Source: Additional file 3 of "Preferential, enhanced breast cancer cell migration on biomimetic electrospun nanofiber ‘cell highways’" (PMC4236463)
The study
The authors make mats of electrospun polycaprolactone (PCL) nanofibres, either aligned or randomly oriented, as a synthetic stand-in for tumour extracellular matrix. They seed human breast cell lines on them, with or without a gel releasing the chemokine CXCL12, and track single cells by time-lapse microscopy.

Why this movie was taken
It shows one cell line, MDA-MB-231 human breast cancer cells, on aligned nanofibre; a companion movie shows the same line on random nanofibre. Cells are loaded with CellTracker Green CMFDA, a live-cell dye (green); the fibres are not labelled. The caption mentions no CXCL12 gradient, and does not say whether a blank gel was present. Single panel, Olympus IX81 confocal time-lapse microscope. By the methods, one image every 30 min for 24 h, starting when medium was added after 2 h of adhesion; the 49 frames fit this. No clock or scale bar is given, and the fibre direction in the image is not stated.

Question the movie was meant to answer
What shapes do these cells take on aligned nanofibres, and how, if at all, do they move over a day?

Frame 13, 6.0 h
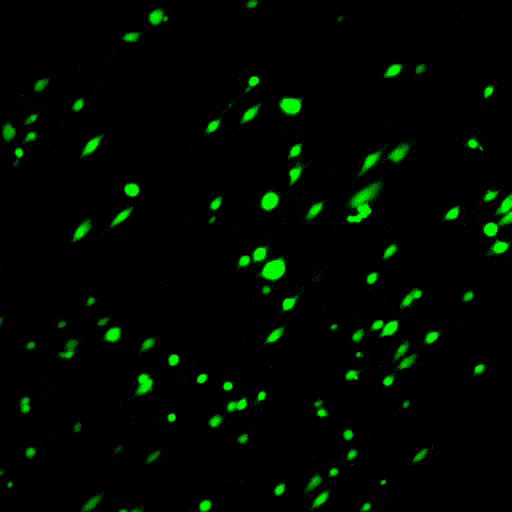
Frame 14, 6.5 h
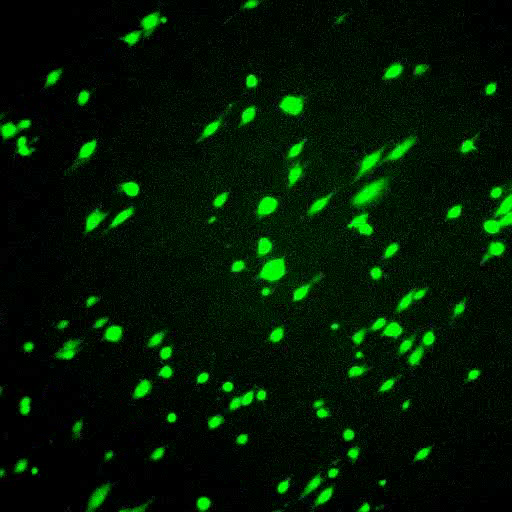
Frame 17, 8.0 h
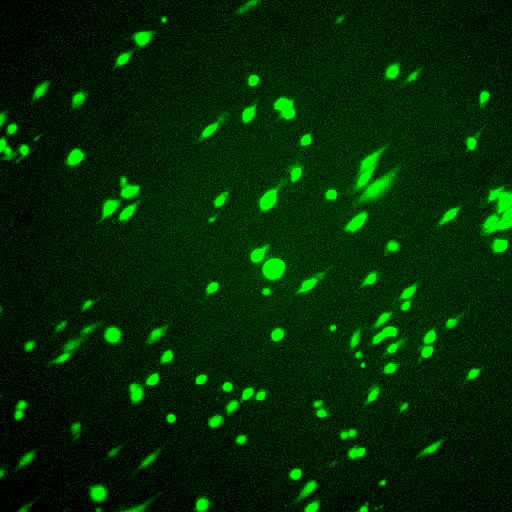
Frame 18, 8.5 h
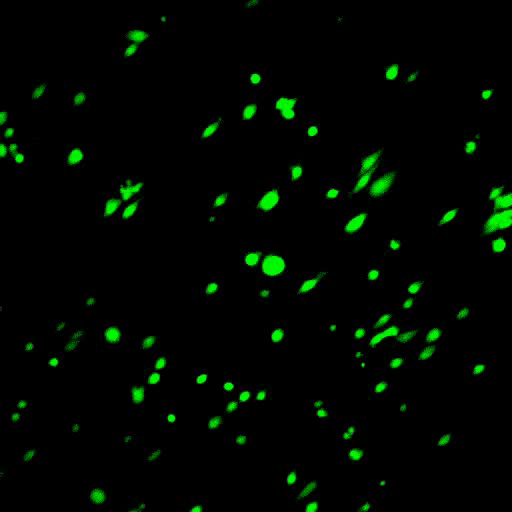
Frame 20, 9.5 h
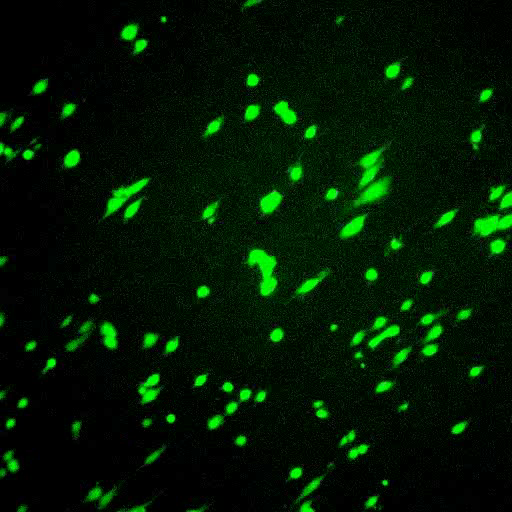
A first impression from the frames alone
Some of the clearest divisions are oriented across the fibre axis, not along it. Seen: the two daughters at 4.0-4.5 h lie on a line steeply across the common spindle axis. The splitting round cell at 5.0 h is also stretched across it, and the lobes of the giant cell are off-axis from 9.5 h to 10.5 h. Known: in many adherent cells the mitotic spindle follows the interphase long axis or the retraction fibres left along adhesions, which predicts division along the fibres. Inference: these cells may round so completely that they lose the fibre cue, may divide across a bundle of fibres, or the daughters may rotate within the 30 min interval. Crosswise division would place daughters on neighbouring fibres and spread a clone sideways, which crawling rarely does here. Other divisions, such as the top-centre one at 16.5 h, leave daughters along the axis, so this is not universal.

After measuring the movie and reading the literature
Dividing cancer cells split at many angles
On parallel fibres that line up nearly every resting cancer cell, the nine cells seen splitting in this movie showed their two daughters at angles from straight along the fibres to straight across them, but images every half hour cannot tell crosswise splitting from daughters that turned afterwards.

What cannot be tested comes first. The movie has no labelled chromosomes, spindle or fibres, and one frame per half hour. So it shows where daughter pairs lie, not how the spindle was set, and the random-fibre control cannot be scored.

Between divisions these breast cancer cells lie almost parallel: a median 6 degrees from a shared axis, with 2.4% of detections more than 60 degrees off. The reader noticed that some dividing cells ignore this axis. Two of the three named events hold up. A cell right of centre balls up, furrows 84 degrees off axis at 4.0 h, and is two crosswise balls at 4.5 h. Another, lower right, is a crosswise dumbbell at 5.0 h. The third, the giant cell, is not a completed division: one giant cell of the original size returns. A further crosswise split occurs bottom left at 9.0 h.

Is crosswise special? An angle-blind candidate search, sorted by eye, gave nine usable splits: 0, 13, 28, 37, 48, 51, 83, 84 and 84 degrees off axis. Three of nine are crosswise, as many as chance gives. In the aligned CXCL12 movie seven weaker candidates run from 1 to 74 degrees, one of them above 60 and that one inside a cluster. So the claim kept is narrow: daughter pairs in this movie show no detectable fibre preference. A modest bias cannot be excluded, and three pairs near 84 degrees sit awkwardly with pure tumbling.

The cause is unseen. Mothers are smooth discs, and pairs swing a median 30 degrees per frame, though some of that may be segmentation. The 5.0 h pair lies along the fibres an hour later. Daughters therefore rotate, one of the reader's own alternatives; the still-joined crosswise dumbbells hint at true off-axis cleavage without proving it.

The sideways-placement idea fares better than I first thought. Two of the three crosswise pairs remain about 12 pixels, one cell width, apart across the axis 2.5-3.5 h later; the third becomes end to end (positions). Whether clones spread sideways is untested.

The source paper, in the text and figures read, treats migration only (Fig 6 by caption). Nearest is PMC4872764: MDA-MB-231 cells that stay elongated in collagen divide along their axis. Oncogenic Ras severs the retraction fibres that store orientation (PMC7614879), and a subset of HeLa cells divides off-axis (PMC12193269). What is left as new is a small count on aligned electrospun fibre: a new case of a known kind.

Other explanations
1. Cleavage follows the fibre axis and the daughters only rotate within the 30-min gap (about 0.25). For: measured swings, median 30 deg. Against: (a) in frame 9 and (b) in frame 11 are still joined dumbbells across the axis; not decisive, since a joined pair can turn.
2. Modest fibre bias hidden by small n (about 0.17). For: the CXCL12 movie leans slightly along the axis (mean cos2 +0.18; chance probability 0.25), pooled 16 split 6/6/4 by 30-deg third. Against: main movie mean cos2 -0.06.
3. A true preference for crosswise division (about 0.05). For: 3 of 9 at 83-84 deg. Against: flat census, 1 of 7 crosswise in the CXCL12 movie.
4. Not divisions (about 0.03 for the whole set, but true of single cases): giant cell (failed or reversed cleavage, or contraction), blebbing cell at (331,231), colliding pair at (266,380).
5. Observer salience: crosswise pairs stand out among spindles. Probably explains why these were noticed (inference); compatible with all the above.
6. Stage drift or rotation: rejected, <1 px shifts.

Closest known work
Nearest: PMC4872764 (opened, passages). Same: MDA-MB-231, round versus axis-guided division, fibrous matrix; elongated mitotic cells divide along their long axis in 3D collagen (R2 0.966 for MDA-MB-231), while on 2D <5% of MDA-MB-231 divide elongated. Differs: collagen gel, and the rule concerns elongated mitoses, whereas the mothers here are round.
PMC7614879 (opened, passages). Same: oncogenic Ras severs retraction fibres and disturbs division orientation and respreading, with roughly 30-40% of cells affected. Differs: MCF10A with induced HRas, largely angle to the substrate plane, no fibres.
PMC12193269 (opened, passages). Same: a subset of HeLa cells divides off the interphase long axis; FAK-null cells fail to follow it. Differs: no fibres, other cells.
PMC11699613 (opened, passages): MDA-MB-231 among lines on aligned electrospun fibres; the search for mitosis or division returned nothing relevant.
PMC7521479 (abstract only): cells normally keep the interphase axis through rounding.
Left as new: only a count of daughter-pair angles for this line on aligned electrospun PCL, which I did not find in print.

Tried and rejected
First detector missed the 4.0 h split and was widened; its 155 main-movie candidates (39 + 116) were viewed as strips. (266,380) frame 10 is a collision. (331,231), (131,192), (291,476), (315,123) bleb or pinch and return to one body; not counted. (92,428) frame 35 ambiguous; not counted. Automatic local axis failed for the bottom-left event (4 cells, 10 deg); the global axis was used. 
Corrected on re-check, against my first draft: I had said sideways placement was not supported. From the positions in a check, pair (a) is 33 px apart and 22 deg off axis in frame 14, so still about 12 px sideways; the bottom-left pair is also about 12-13 px sideways in frames 23 and 26, and in frame 26 again about 58 deg off. Thus 2 of 3 crosswise pairs keep about one cell width of sideways offset for 2.5-3.5 h; 1 of 3, pair (b), becomes end to end. No comparison with along-axis pairs was made, so clone spreading is untested.

